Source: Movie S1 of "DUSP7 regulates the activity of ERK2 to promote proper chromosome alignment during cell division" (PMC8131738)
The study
The authors ask what the dual-specificity phosphatase DUSP7 and the kinase ERK2 do during division of cultured human cells. They deplete, overexpress or inhibit these proteins and examine the cells by fixed and live microscopy.

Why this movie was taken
It is the bright-field view of a representative control cell, for comparison with cells treated with DUSP7 siRNA. The cell is a human HCT116 cell expressing GFP-H2B (a chromatin label), transfected with negative control siRNA and synchronised with thymidine. The GFP channel is supplied as a separate movie, so no fluorescent marker is shown here: grey levels are transmitted light only. Single panel, 20x air objective, 37°C, 5% CO2. Imaging began six hours after thymidine release and ran for 18 hours, with one image every 5 min; this file is a short excerpt with about 24 distinct images, each apparently repeated in the file. There is no printed clock or scale bar, and the excerpt's start time is not stated.

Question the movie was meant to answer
How does a control cell go through division, and how long does it take?

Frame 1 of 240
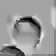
An HCT116 colon carcinoma cell, released from a thymidine block and carrying a harmless control siRNA, is being followed towards division to set the normal timetable against which DUSP7-depleted cells will be judged. In human cells generally, CDK1-cyclin B drives entry into mitosis: chromatin condenses, the nuclear envelope breaks down, adhesions loosen, and cortical actomyosin with osmotic pressure rounds the cell, giving the spindle room to capture chromosomes. The spindle checkpoint then holds back the anaphase-promoting complex until kinetochores are attached; its release separates the chromatids, and an actomyosin ring cleaves the cell. DUSP7 can dephosphorylate ERK2, so the study asks whether restraining ERK2 matters for this sequence.

At this moment the cell is a single, undivided body beside a neighbour, with part of its outline too poorly resolved in this heavily compressed picture to call it round. Its steep edge bends transmitted light into a dark rim and bright fringe, strongest on one side, which suggests it is already fairly tall and perhaps rounding for mitosis. A loosely attached late interphase cell could look similar. No furrow is present, and no nuclear boundary can be resolved here, but the paired GFP-H2B recording of the cell shows one undivided chromatin mass at the same moment. Its stage within late G2 or prophase remains open.

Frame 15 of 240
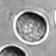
The cell lets go of its last visible anchorage and becomes rounder, as expected of a cell entering mitosis. Until this step it was a teardrop, its narrow end drawn to a point beside the neighbour and its length about 16% greater than its width. Within one 5 min interval the point is gone, the outline is smoothly curved all round, the excess length has fallen to about 9%, and a clear gap separates the two cells.

Probably CDK1 activity has weakened focal adhesions while RhoA-driven cortical actomyosin tension, balanced by internal pressure, pulls in the remaining tail. In HeLa cells the exchange factor Ect2 starts this by leaving the nucleus in prophase, and rounding begins about 6 min before the nuclear envelope breaks down (PMC3763371).

Transmitted light alone could not exclude an interphase cell retracting a protrusion, but the paired GFP-H2B recording makes mitotic entry much the better reading. Before the step the chromatin fills a single bent nucleus with a coarse, prophase-like texture; after it the chromatin has broken up into two uneven clumps joined by a thin arc, spread wider than the old nucleus was. The envelope is therefore probably breaking down at about this time, although nothing here labels it. In this view granules, probably organelles and vesicles, fill the cell with no distinct nuclear outline.

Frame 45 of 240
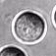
The cell is finishing its rounding and is now in prometaphase, its spindle beginning to collect the chromosomes. In one 5 min interval its slightly angular outline relaxes into a nearly perfect circle, the length falling from about 9% above the width to less than 1%, while the projected area changes only about 3%. An evenly tensed actomyosin cortex pushing against internal pressure would produce this, and because the cell does not respread, mitotic rounding is more likely than a passing retraction.

In transmitted light the coarse bright granules near the centre have given way to a finer, rearranged texture, in which no chromosomes can be picked out. The paired GFP-H2B recording shows what lies beneath: the wide, clumped chromatin has drawn together into a smaller central rosette with arms pointing outward. In HeLa cells such a rosette consists of chromosomes attached side-on to microtubules of the young spindle, gathered mainly by dynein (PMC5832872); the same is a reasonable guess here. With many kinetochores presumably not yet attached end-on to both poles, the spindle checkpoint is probably still active. There is no elongation or furrow, hence no sign of anaphase.

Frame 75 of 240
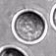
The cell stays fully rounded and undivided for another 5 min while, still in prometaphase, it gathers its chromosomes more tightly. Its diameter barely changes and its outline stays circular, with no polar elongation, furrow or respreading, so cortical tension and internal pressure appear balanced.

The granules inside keep moving: the bright cluster near the centre has rearranged and the texture differs throughout the cell. Organelles are probably being shuffled by spindle and actin activity, though slight rotation or refocusing could contribute. Transmitted light shows no chromosome plate, and this is not just poor contrast: in the paired GFP-H2B recording the spiky rosette has become a more compact, brighter clump, open on one side, but it is not yet a flat band. Microtubule motors and kinetochore fibres are presumably bringing chromosomes toward the spindle equator.

The cell lost its tail only about 10 min ago. HCT116 cells took 23 ± 6 min from the onset of rounding to anaphase in another live-imaging study (PMC2719800), so incomplete alignment at this point is no evidence of an arrest.

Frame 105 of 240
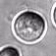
The cell is now drawing its chromosomes into a band, passing from prometaphase toward metaphase. Over 5 min its circular outline hardly changes, so the cortex is still evenly tensed, with no polar lengthening or equatorial narrowing to suggest that anaphase has begun.

Inside, the scattered central granules have given way to one strong bright body just off centre with dark patches beside it. This is probably the first trace of the chromosomes in transmitted light rather than a chance regrouping of organelles: in the paired GFP-H2B recording the chromatin clump has flattened in the same interval into a bent band, about twice as long as it is wide, lying over these patches. Kinetochore motors and chromokinesins probably push and pull the chromosomes toward the equator, where sister kinetochores come under opposite pulls.

The bend suggests that alignment is unfinished, and one or a few unattached kinetochores would be enough to keep the spindle checkpoint on. The cell lost its tail about 15 min ago, which leaves it well within the usual time for this cell line.

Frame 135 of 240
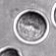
The cell has gathered its chromosomes into a metaphase plate. A continuous, slightly kinked dark band with a bright edge crosses its middle, where 5 min earlier there were only separate dark patches and one bright body. The band spans about two-thirds of the cell's width and ends short of the cortex on both sides, as a plate seen edge-on should. The paired GFP-H2B recording confirms it: chromatin lies along this band and has changed from a bent, thick band to a straighter, thinner one. Condensed chromatin probably refracts light differently from the cytoplasm, giving the paired contrast. Kinetochore microtubules and chromokinesins would have brought the chromosomes there.

The straightening means that most chromosomes are now balanced between the two poles, although a slight kink and a taper at one end leave room for a few not fully aligned. The cell lost its tail about 20 min ago and remains circular, with no separating chromatin masses, elongation or furrow, so anaphase has not begun. It has shifted slightly sideways without changing shape, consistent with weak adhesion.

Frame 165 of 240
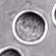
The cell remains in metaphase, round and undivided, and still holds its chromosome plate even though the plate can no longer be seen in transmitted light. Over 5 min the continuous dark and bright line across the middle has broken into scattered dark patches among fine granules. Had the spindle tipped or turned, the chromatin would look rounder or lie at a new angle, but the paired GFP-H2B recording shows one band still edge-on, within a few degrees of its earlier direction and only slightly thicker and shorter. The loss of the line is therefore probably a change in focus or in the way the plate bends light, not a biological event, and the metaphase reading stands.

The chromatin has not split, the cell's diameter is unchanged and no furrow has formed, so anaphase has not visibly begun. The slight thickening could reflect ordinary back-and-forth movement of chromosomes about the equator; it is too small to count as separation. About 25 min after losing its tail the cell is waiting with aligned chromosomes, but neither view reports whether the last kinetochores have attached and silenced the spindle checkpoint.

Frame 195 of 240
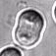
The cell has entered anaphase and begun cytokinesis, so the spindle checkpoint has been satisfied. Within a single 5 min interval, some 30 min after the tail was lost, the circular body has lengthened by about a fifth to a quarter and narrowed by about a fifth across its middle, with a shallow waist on both flanks. Two short, paired dark-and-bright bands now lie across the long axis, one on each side of the waist. They are the separated sister chromatid sets: the paired GFP-H2B recording shows two parallel chromatin bars there, each shorter than the metaphase plate, separated by just under half the cell's length, with no lagging chromatin visible between them at this resolution. They have moved apart almost at right angles to the earlier plate, so the spindle kept its direction.

The underlying switch is presumably APC/C-Cdc20: it destroys securin, freeing separase to cut cohesin, and cyclin B, lowering CDK1 activity. Spindle elongation then drives the sets apart, while the midzone, probably the fairly uniform region between the bands, activates RhoA through centralspindlin and Ect2. The resulting actomyosin ring draws in the equator as the poles relax outward, bringing one end up against a neighbour. The two halves are nearly equal in area, so the furrow looks symmetric; it is still wide open, so the daughters share cytoplasm.

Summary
In human cells, mitosis links cell shape to chromosome state: cortical actomyosin rounds the cell, the spindle checkpoint withholds APC/C-Cdc20 until kinetochores attach, and its release triggers chromatid separation and cleavage. The excerpt holds eight distinct images, one per 5 min, so it covers about 35 min. The cell begins as a teardrop with its tail beside a neighbour (0 min), loses the tail by 5 min and is circular by 10 min, then stays round and undivided to 30 min. The paired GFP-H2B recording gives the chromosome state: a single prophase-like nucleus (0 min), dispersed clumps (5), a prometaphase rosette (10), a tighter clump (15), a bent band (20), a metaphase plate (25–30) and two separated chromatid sets (35). In transmitted light the plate is clear only at 25 min; it is lost from view at 30 min although the chromatin has not turned. By 35 min the cell has elongated by about a fifth to a quarter around a shallow furrow: anaphase with early cytokinesis.

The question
Largely answered up to early cytokinesis. This control cell rounds (frames 1–45), holds a round shape while its chromosomes align (45–165; plate plain in transmitted light at 135), then segregates them and starts a symmetric-looking furrow (195). Tail retraction to visible anaphase takes about 25–35 min. Envelope breakdown is not labelled; if it fell between 0 and 10 min, as the chromatin suggests, it preceded anaphase by about 20–35 min. The plate, counted from the bent band, precedes anaphase by roughly 10–20 min. The furrow is still open in the last image, so its closure, abscission and respreading cannot be timed. One control cell sets no normal range, and by itself the movie says nothing about DUSP7's role.

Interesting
1. The timing looks ordinary for this line: HCT116 cells took 23 ± 6 min from the onset of rounding to anaphase in another study (PMC2719800). Thymidine, transfection and imaging light therefore did not obviously delay this cell. Confidence is moderate, because rounding began before the excerpt or early in it. Test: time many unsynchronised, low-light controls from envelope breakdown.

2. In the companion DUSP7 siRNA recordings, a cell starting with a similarly undivided nucleus separates its chromatin only at about 95–100 min, after an unstable, turning plate. This would fit slow or insecure chromosome attachment after depletion. Confidence is low, from one selected cell per condition. Test: score many cells, rescue with siRNA-resistant DUSP7, and measure Mad2 at kinetochores.

3. The spindle hardly turns once the plate has formed: the chromatids part almost at right angles to the plate, toward a pole that ends against the neighbour. In HeLa cells the axis follows the edges that retract during rounding (PMC4910015), but here the tail and division axis differ by roughly 25–40°, so the match is loose. Test: compare tail and spindle angles in many cells, on micropatterns and with LGN or dynein depleted.

